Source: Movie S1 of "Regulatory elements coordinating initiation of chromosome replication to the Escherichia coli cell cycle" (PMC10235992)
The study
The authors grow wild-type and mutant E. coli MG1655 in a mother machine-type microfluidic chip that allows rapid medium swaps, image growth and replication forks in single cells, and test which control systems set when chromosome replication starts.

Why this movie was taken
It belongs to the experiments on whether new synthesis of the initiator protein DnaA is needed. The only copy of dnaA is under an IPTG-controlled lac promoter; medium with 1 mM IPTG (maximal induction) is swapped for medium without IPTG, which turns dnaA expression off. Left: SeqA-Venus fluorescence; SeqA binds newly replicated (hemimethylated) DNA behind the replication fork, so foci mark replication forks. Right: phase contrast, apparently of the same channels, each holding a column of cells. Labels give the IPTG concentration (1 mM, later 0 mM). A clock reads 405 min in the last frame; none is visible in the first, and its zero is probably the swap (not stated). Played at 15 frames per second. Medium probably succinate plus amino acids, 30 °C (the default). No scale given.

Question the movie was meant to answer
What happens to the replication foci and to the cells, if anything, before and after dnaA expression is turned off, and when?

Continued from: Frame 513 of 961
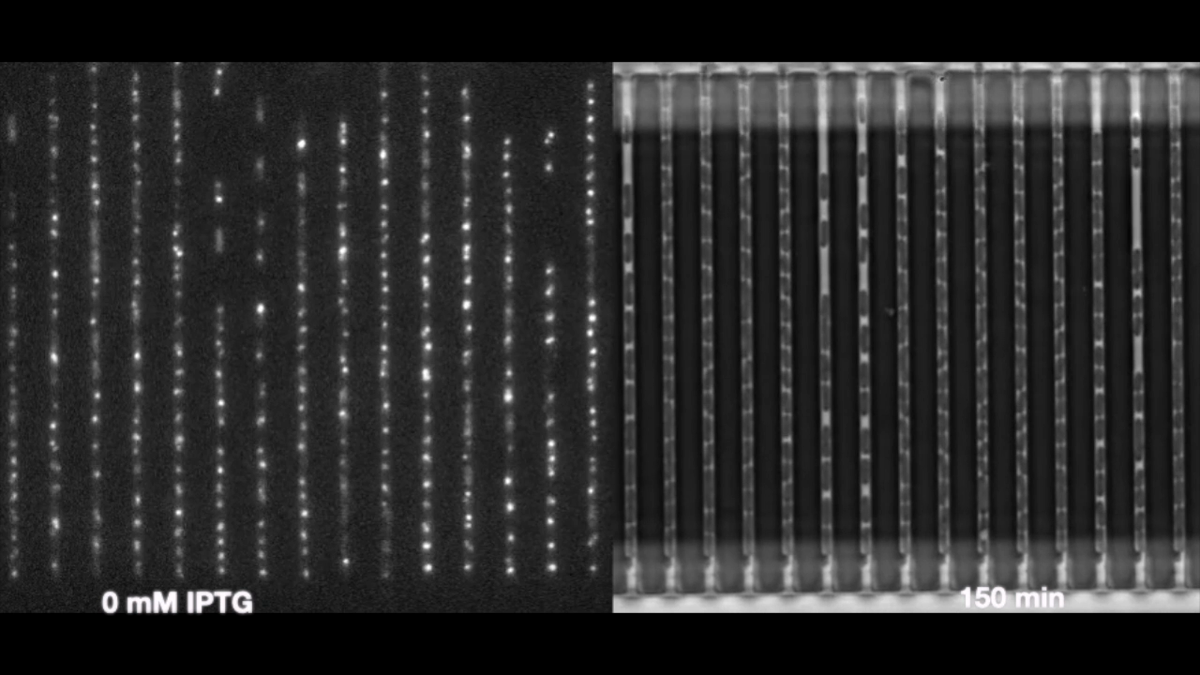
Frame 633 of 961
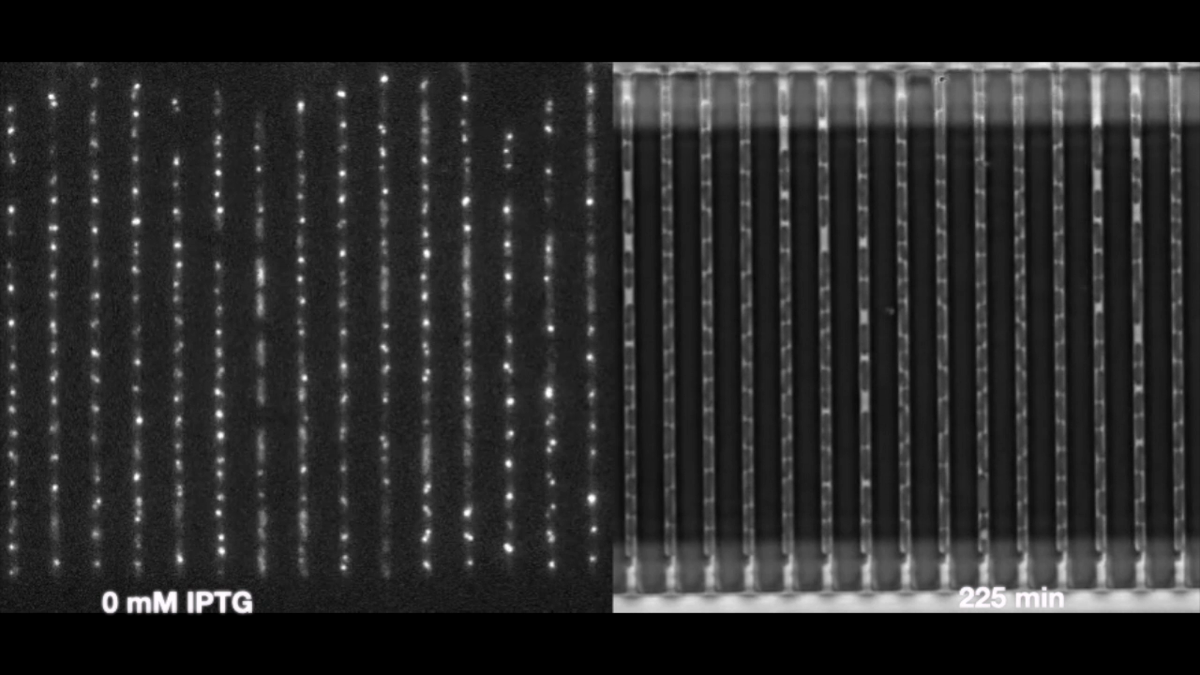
The cells are still starting replication 225 min after losing the inducer, but many now pause between rounds, often with neighbouring kin. The eighth column from the right, whose haze I flagged as persistent, carries long stretches of diffuse SeqA-Venus around 195-210 min, then regains mostly single, regularly spaced foci. That haze was a delay rather than an arrest. In the seventh column from the right, runs of hazy neighbours regain foci almost together, once at about 165 min and again at about 195 min. In the gapped ninth column from the right, foci give way to bright, even haze across several separate cells within about 15 min, as expected when rounds end. Close relatives probably inherit similar amounts of DnaA and similar timing, which would explain why they start and stop in runs.

The earlier thinning has largely levelled off. Packed columns hold about 1.2-1.4 foci per cell through most of this interval, against about two with IPTG, so initiation is roughly keeping pace with growth in cells that overlap fewer rounds. It does so although about four doublings have passed, which would dilute DnaA more than 15-fold if none were being made.

Cells keep their length and their doubling time of about 52 min, so neither growth nor division has yet suffered. Packed cells pushing outward partly refill some gaps.

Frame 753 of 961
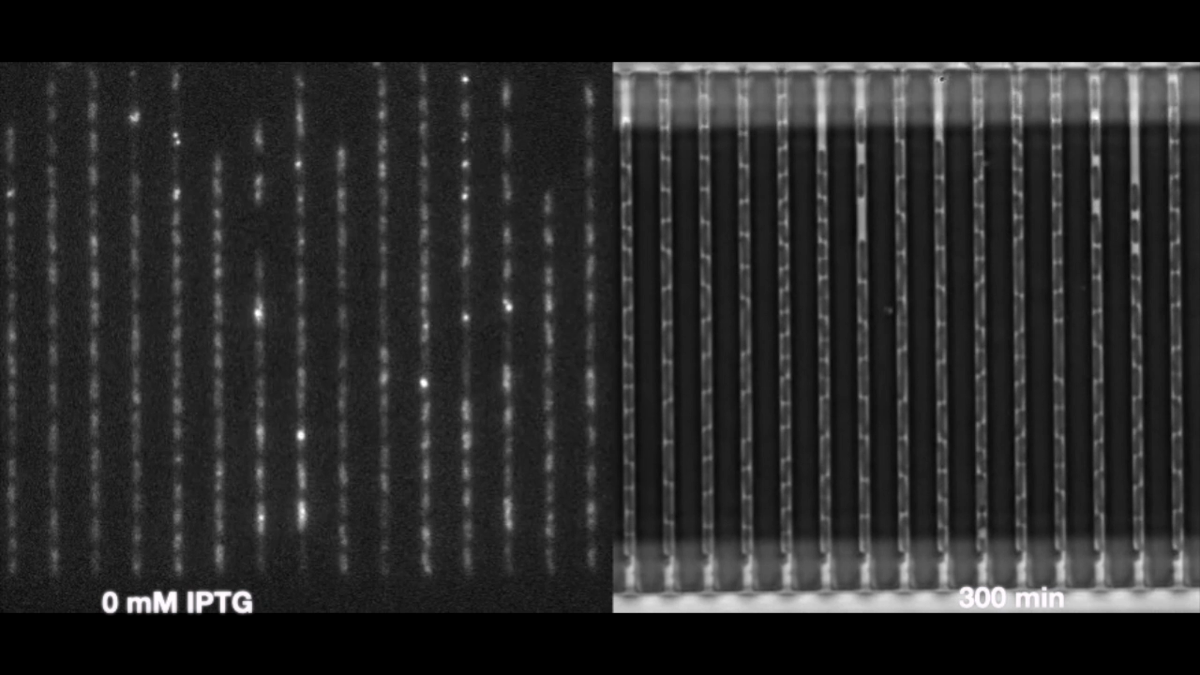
The cells are now running out of replication across the population: rounds are finishing and most are not being replaced. Between about 240 and 270 min SeqA-Venus foci vanish from long stretches of most columns; sharp ones fall by more than half from 225 to 270 min, and by 300 min nearly all cells hold only diffuse patches. The protein is therefore still present, probably spread over nucleoids, but has lost its clustered hemimethylated DNA. The few neighbours still showing sharp spots argue against a focus shift.

Unlike the earlier hazy pauses, most of these persist. Lineages do not stop together: the eighth column from the left keeps foci longest, and a few hazy cells in the fourth, fifth and twelfth start again at about 255-270 min with one bright focus each. By 240 min the cells have doubled about 4.5 times since the swap, enough to dilute inherited DnaA more than 20-fold if none is made. That probably takes each store below what prompt initiation needs, while existing forks run to completion. The long lag fits a large store after maximal induction.

Growth continues but begins to slow, from a doubling time of about 52 min to just over 60, and packed cells push into several gaps. Cells still divide: boundaries are only slightly farther apart than before, and filaments are not evident.

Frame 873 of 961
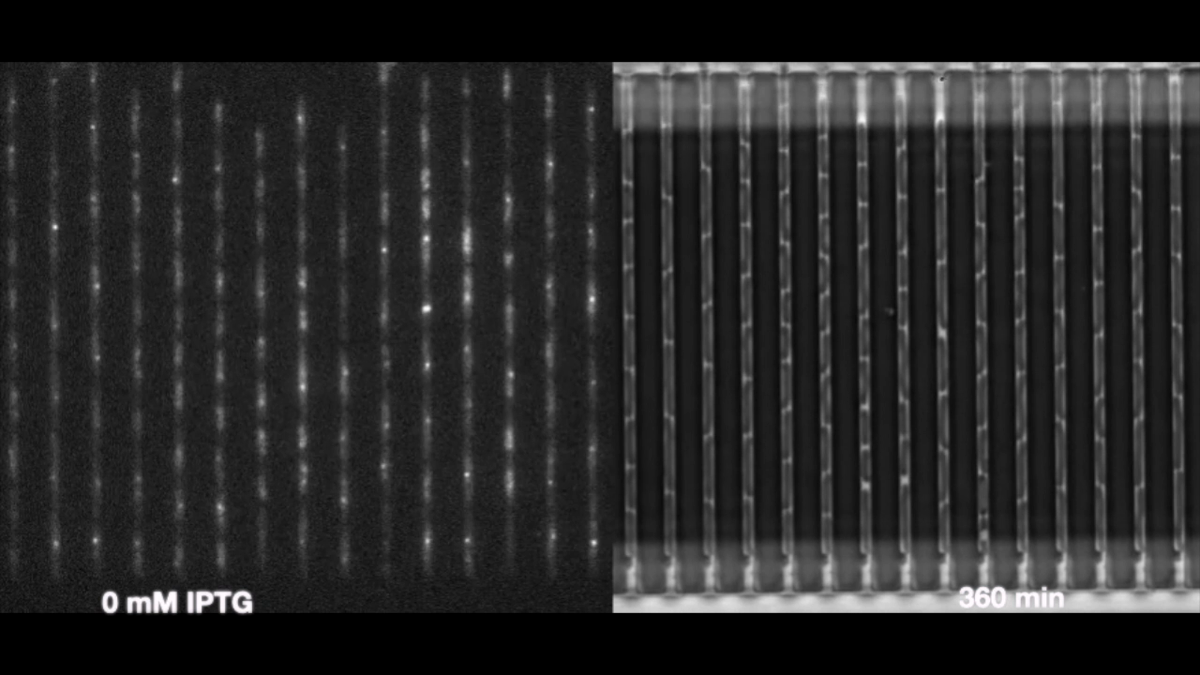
The cells pass through a deep but staggered lull in replication, and some then start again. By 315-330 min even lagging lineages, such as the seventh and eighth columns from the left, lose most of their bright SeqA-Venus foci. The first new small, sharp foci appear in hazy cells from about 315 min, for example deep in the second and fifth columns, before the last old rounds have gone. More follow from 345 min, and by 360 min they are scattered through most columns, mainly one per diffuse patch. My reading of a lasting stop at 300 min was therefore premature. Foci emerge cell by cell beside patches that stay hazy, while phase contrast stays equally sharp, so refocusing does not explain them. Cells may reach initiation later and larger with the remaining DnaA, or the promoter may leak a little; the movie cannot separate these.

Division has nearly stopped while growth goes on. Few new boundaries form after about 315 min, and the average spacing between them rises from 30% to over 70% of a cell above the induced length, much of it within about 45 min. The last rounds mostly finished at 240-270 min, so their daughters could still separate; after that, few completed chromosomes were left to divide around. Growth slows further, to a doubling time of 70-80 min, but still closes most gaps. SeqA-Venus patches, probably nucleoids, lie farther apart.

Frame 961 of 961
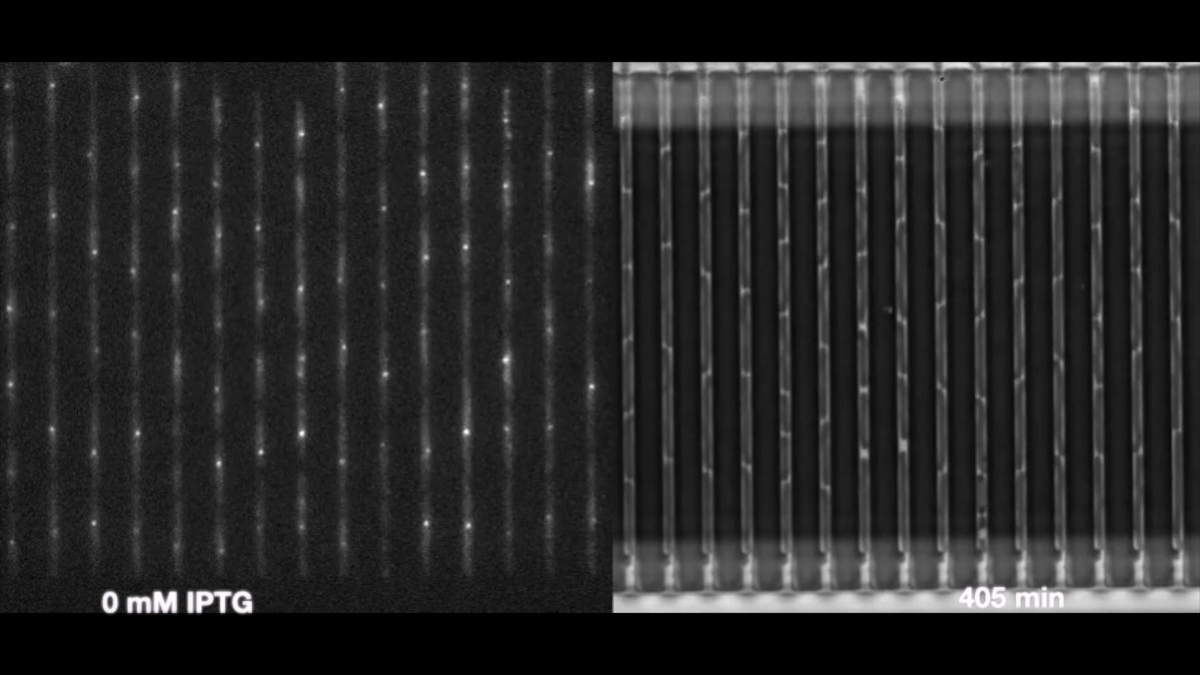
The cells are replicating again, but sparsely. By 405 min nearly every column carries small, sharp SeqA-Venus foci, mostly single and widely spaced, about two for every three cells, while the hazy patches around them look longer and dimmer. Several of the deepest cells hold one focus through most of this interval, about 45 min, as a full round of replication would require, and foci began at different times in different columns. This supports the restart I read at 360 min. It does not restore the crowded foci seen with IPTG: probably only one origin, or a few, fires per long cell, with little overlap between rounds.

Cell boundaries now lie about two and a half times as far apart as with IPTG, so the cells are long, although no column is one unbroken filament. New boundaries still form only rarely. Growth slows again, to a doubling time of roughly 80-100 min. In other work, E. coli that cannot start replication grow more slowly as their genome becomes diluted in a larger cell, through limited transcription (PMC11666246); the same may be happening here.

DnaA shutoff therefore acts slowly: foci thin first, initiation largely lapses around 270-345 min, then returns at low frequency. Inherited DnaA, perhaps recycled into its ATP form, probably sustains many initiations. Whether the late ones use that remnant or leaky expression remains open without measuring DnaA.

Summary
DnaA bound to ATP opens oriC and launches forks; SeqA-Venus gathers on the hemimethylated DNA behind them and disperses when a round ends. With 1 mM IPTG, short cells doubling in about 52 min carried dense, unsynchronised foci, about two per cell, so initiation kept pace with growth. After the swap, replication did not stop promptly, but foci thinned steadily at unchanged cell length: about 1.7 per cell by 75 min, 1.5 by 105 min and 1.2 by 150 min, as expected if growth dilutes inherited DnaA and rounds overlap less. New rounds still started throughout, and foci then held near 1.2-1.4 per cell until 225 min, with hazy pauses and restarts often shared by neighbours. Foci vanished from most cells between about 240 and 300 min, and from lagging lineages by 315-330 min. Single foci returned in some cells from about 315 min, more widely from 345 min, and were widespread but sparse by 405 min. Growth continued throughout but slowed from about 250 min, to a doubling time of roughly 80-100 min. Division continued normally until about 285-300 min, then nearly stopped, leaving cells about 2.5 times longer by 405 min, probably because few completed chromosomes were left to divide around.

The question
The movie answers it partly. Foci were dense and stable before the swap (frames 1-225). Afterwards they thinned by about a fifth at 75 min (frame 359), new ones still formed at 120 min (frame 459) and at 165-225 min (frames 531-633), they largely lapsed at about 270-345 min (frames 713-845), then returned sparsely in elongated cells (frames 873-961). Many initiations therefore do not need induced dnaA expression: about four doublings passed before the collapse. Its loss eventually makes initiation rare and cells long. A later paper describes the published study as finding that initiation persists for several generations after shutoff, with DnaA supplied in excess beforehand (PMC12626423). The movie does not show whether any new DnaA synthesis is strictly required: DnaA was not measured, promoter leakage is possible, and there is no IPTG-maintained control after the swap.

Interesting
1. Initiation returned after a deep lapse, when about six to seven doublings would have diluted the original DnaA roughly 100-fold. Cells may have reached a threshold late and large with leaky or recycled DnaA, or a few may use another route. I am confident of the return, because single cells gain a focus that lasts tens of minutes; the cause is open. Tests: measure DnaA in single cells, repeat with a tighter shutoff, and record longer.

2. Neighbouring cells often turned hazy or regained foci together, while columns lapsed at different times. Kin may inherit similar DnaA amounts and replication timing. The clustering is visible; the inheritance is a guess. Test: track lineages with a DnaA reporter and compare sisters with unrelated cells.

3. Growth slowed only once foci were vanishing, and most while cells were long. In replication-arrested E. coli, genome dilution limits transcription and growth (PMC11666246), and the same may hold here. The slowing is measured, but without a control kept in IPTG, light exposure or ageing in the channel could contribute. Test: run that control and compare each cell's growth rate with its DNA content.

